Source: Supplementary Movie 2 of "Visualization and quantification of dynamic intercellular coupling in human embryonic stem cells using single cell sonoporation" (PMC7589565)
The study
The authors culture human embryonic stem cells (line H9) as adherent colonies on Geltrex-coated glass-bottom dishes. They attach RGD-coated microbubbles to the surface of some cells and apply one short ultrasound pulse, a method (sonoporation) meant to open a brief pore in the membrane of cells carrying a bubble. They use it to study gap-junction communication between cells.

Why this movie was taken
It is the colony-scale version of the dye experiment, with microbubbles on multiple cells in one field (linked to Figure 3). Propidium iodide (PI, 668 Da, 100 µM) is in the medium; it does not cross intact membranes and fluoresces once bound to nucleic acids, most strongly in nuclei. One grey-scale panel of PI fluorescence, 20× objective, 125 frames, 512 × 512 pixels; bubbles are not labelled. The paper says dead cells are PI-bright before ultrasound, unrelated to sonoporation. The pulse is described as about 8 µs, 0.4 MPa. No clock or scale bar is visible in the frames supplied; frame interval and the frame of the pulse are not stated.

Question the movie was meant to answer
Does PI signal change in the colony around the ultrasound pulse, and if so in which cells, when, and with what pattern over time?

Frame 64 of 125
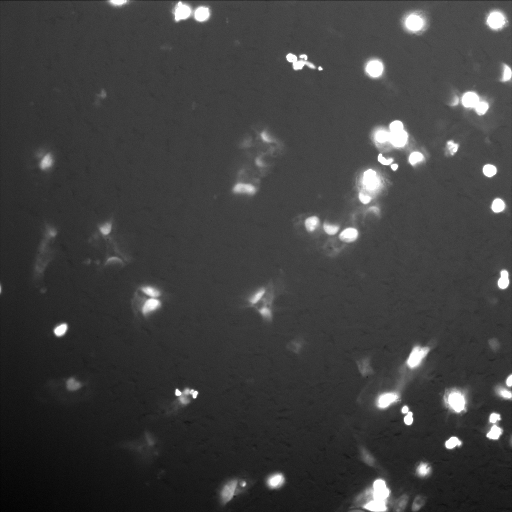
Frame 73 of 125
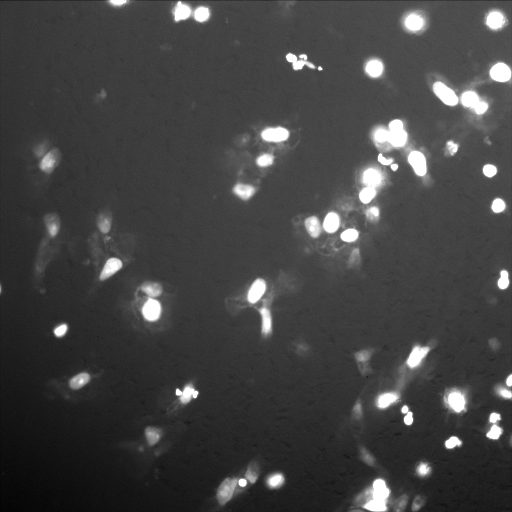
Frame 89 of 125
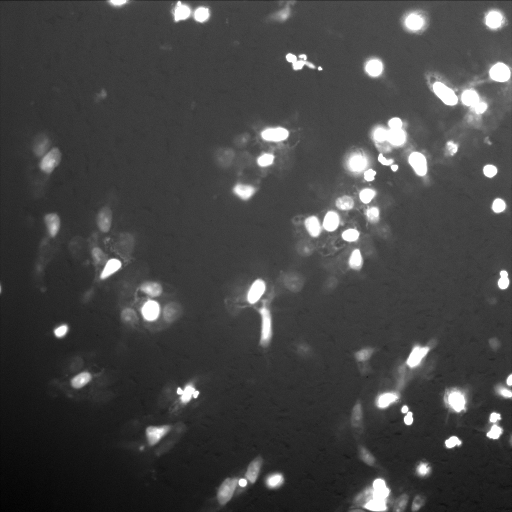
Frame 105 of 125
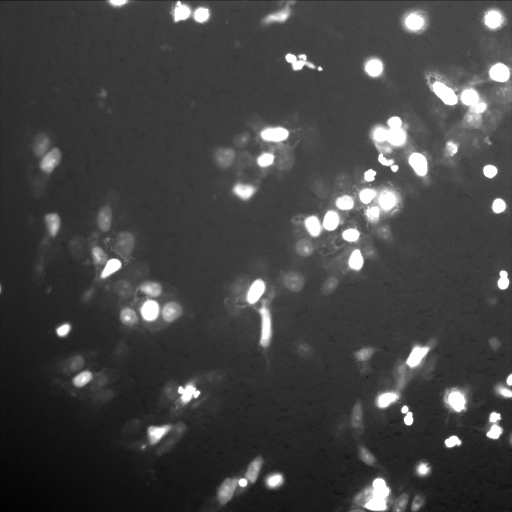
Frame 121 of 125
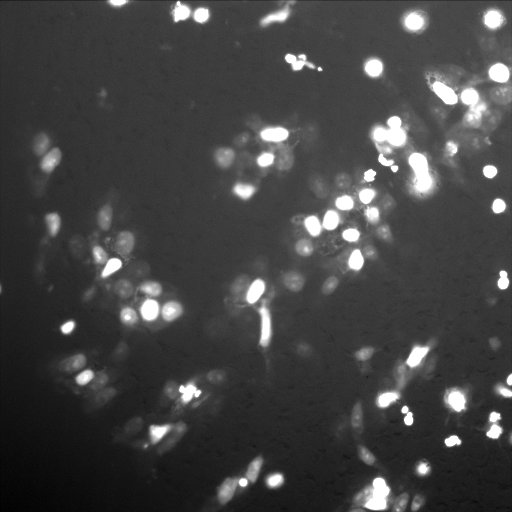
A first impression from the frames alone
A porated, probably resealed cell stays grey beside a saturated neighbour while untouched neighbours of the same cell climb past it. Seen: at frame 64 two nuclei light with facing edges on either side of one entry site. By frame 68 one is saturated and the other grey. From roughly frames 78-89 two flanking nuclei that did not light at the pulse emerge and climb until they approach display brightness, while the grey partner changes little by eye. Inference: if the saturated cell passes dye through junctions, its grey partner should also gain dye unless that cell has closed or lost its junctions. Calcium entry through its own pore could do this, since calcium closes connexin channels in other systems. The wounded cell would then be isolated from the sheet while intact cells keep exchanging dye. However, the saturated source was also wounded and would have to stay open on its other faces, so closure would be local or depend on the contact. The notes call the grey pairs resealed but do not draw out this contrast within one neighbourhood.

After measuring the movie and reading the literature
One early-stained nucleus levels while neighbours fill
After one ultrasound-driven bubble stained two adjacent stem-cell nuclei, the dimmer one nearly stopped gaining dye within a few frames, while two of the three late-staining nuclei nearby kept filling until they passed it; why the dimmer one stayed level was not tested in this movie.

What could not be tested comes first: these movies show no membranes, no calcium in these cells, no junction blocker and no bleaching, and cells that receive no dye stay invisible. The cause of the contrast is therefore open.

The contrast itself is real. A bubble shadow sits between two nuclei until frame 61, dye appears around it at frame 62, and by frame 64 two nuclei are lit on facing edges. The lower clips by frame 70. The upper reaches 182 units by frame 68 and is 189 at frame 103; over frames 72-100 its slope is -0.06 per frame against about 4.3 for the two flanks, which pass it between frames 103 and 114. A third late nucleus nearby does not pass it, so the count is 2 of 3. The grey nucleus is not perfectly level: its total signal rises 21% to frame 80 and 8% more by the end.

Elsewhere in the field, 7 of 9 unclipped early-lit nuclei, this one included, changed by 20 units or less, and 2 kept rising. In Movie S5, 1 of 2 unclipped early nuclei was level, on a track that may be insecure; the other rose by about 40. Levelling is common, not universal, and independent support is weak.

The source paper changes the reading. Figure 5 and Movie S4 show these same nuclei. The saturated one is 'cell 1', which also levels in the unclipped plot; the flanks are cells 2 and 3. The upper nucleus lights in the published panels but is not numbered or plotted.

Junction closure after wounding is possible and has long precedent. The data do not need it. The paper finds dye in only 17-33% of cells next to a sonoporated one, so 67-83% would stay level anyway; 78% here falls inside that. A dark uncoupled cell is never counted, while a porated uncoupled cell shows as a level grey nucleus, and late nuclei were chosen because they rose. The other wounded cell apparently donates, and some level or declining early nuclei may be donors too, which also speaks against general closure. Balanced exchange and low stainable DNA remain open.

A useful next test would label contacts and compare dye receipt by porated and unporated neighbours of one donor, with calcium imaging, a junction blocker and bleaching of the grey nucleus. What is left as new is small: the trace of one published but unplotted nucleus, and a count.

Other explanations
1. Wound-induced junction closure in the grey cell, for example by calcium entry (about 0.15, untested). For: near-zero gain beside fast-filling cells; calcium influx with sonoporation reported by the paper (text); calcium-driven uncoupling established. Against: the saturated cell was wounded too yet appears to donate; 2 of 9 early nuclei kept rising; 78% level matches the base rate.
2. Balanced exchange (about 0.15): gain from the bright cell equals loss to other neighbours. For: two early nuclei declined (91 to 77, 78 to 60), and two level early nuclei have filling neighbours, compatible with level cells still donating, which also counts against closure. Against: nothing lights on the far side of the grey nucleus.
3. Lower stainable DNA, flattening or focus of the grey nucleus (about 0.1). Against: unclipped early nuclei level at many values, about 50-160. Not excluded for this nucleus.
4. Saturated cell still leaking dye from the medium with its nucleus full (compatible with all above). For: Figure 5C shows cell 1 level near 3000 while cells 2 and 3 each reach about 1700, hard to square with sharing of a fixed load unless much weakly fluorescent dye is held elsewhere. Inference read off a plot.
5. Flanks have their own slow leaks: no shadow or entry spot seen at them and onset after about f66; no blocker, not excluded.
6. One binucleate cell: unlikely, since one cytoplasm should not hold two such different levels; no membrane label.
7. Clipping or glow artefact: under 0.05 for the main contrast.

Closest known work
Nearest: PMC7589565 (source, opened): same four nuclei imaged, flanks and cell 1 plotted, heterogeneous coupling reported. Left as new: only the measured level trace of the unplotted second nucleus and the count of 7 of 9 level early nuclei.
PMC7014422 (review, passages opened): injured cells uncouple from neighbours ('healing over'); raised calcium blocks dye transfer and lowers Cx43 conductance. Same proposed mechanism; differs in not concerning sonoporated, resealed stem cells.
PMC7771078 (passages opened): laser killing of single heart muscle cells, calcium spread, uncoupling discussed; differs in lethal injury and in tracking calcium rather than dye.
PMC7933147 (not opened; abstract opening only): effects of sonoporation after resealing in HL-60 cells.
Six searches gave no paper on junction closure in resealed sonoporated cells; a limited search.

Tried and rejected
Early/late colour map suggested near-exclusive classes, but some pairs are one nucleus that moved. Fixed-position measurements gave early nuclei a median change of -17; rejected for the same reason and replaced by peak-following. One early track (y191 x245) rejected because clipping made it level; my earlier 8 of 10 becomes 7 of 9, grey nucleus included. One late track (y158 x285) and one more (y155 x57) rejected because they jumped to other nuclei. Movie S4 rejected as independent support. S5's second unclipped early nucleus is not counted as level. I no longer attribute the small late grey gain to glow from the saturated nucleus, which was falling.

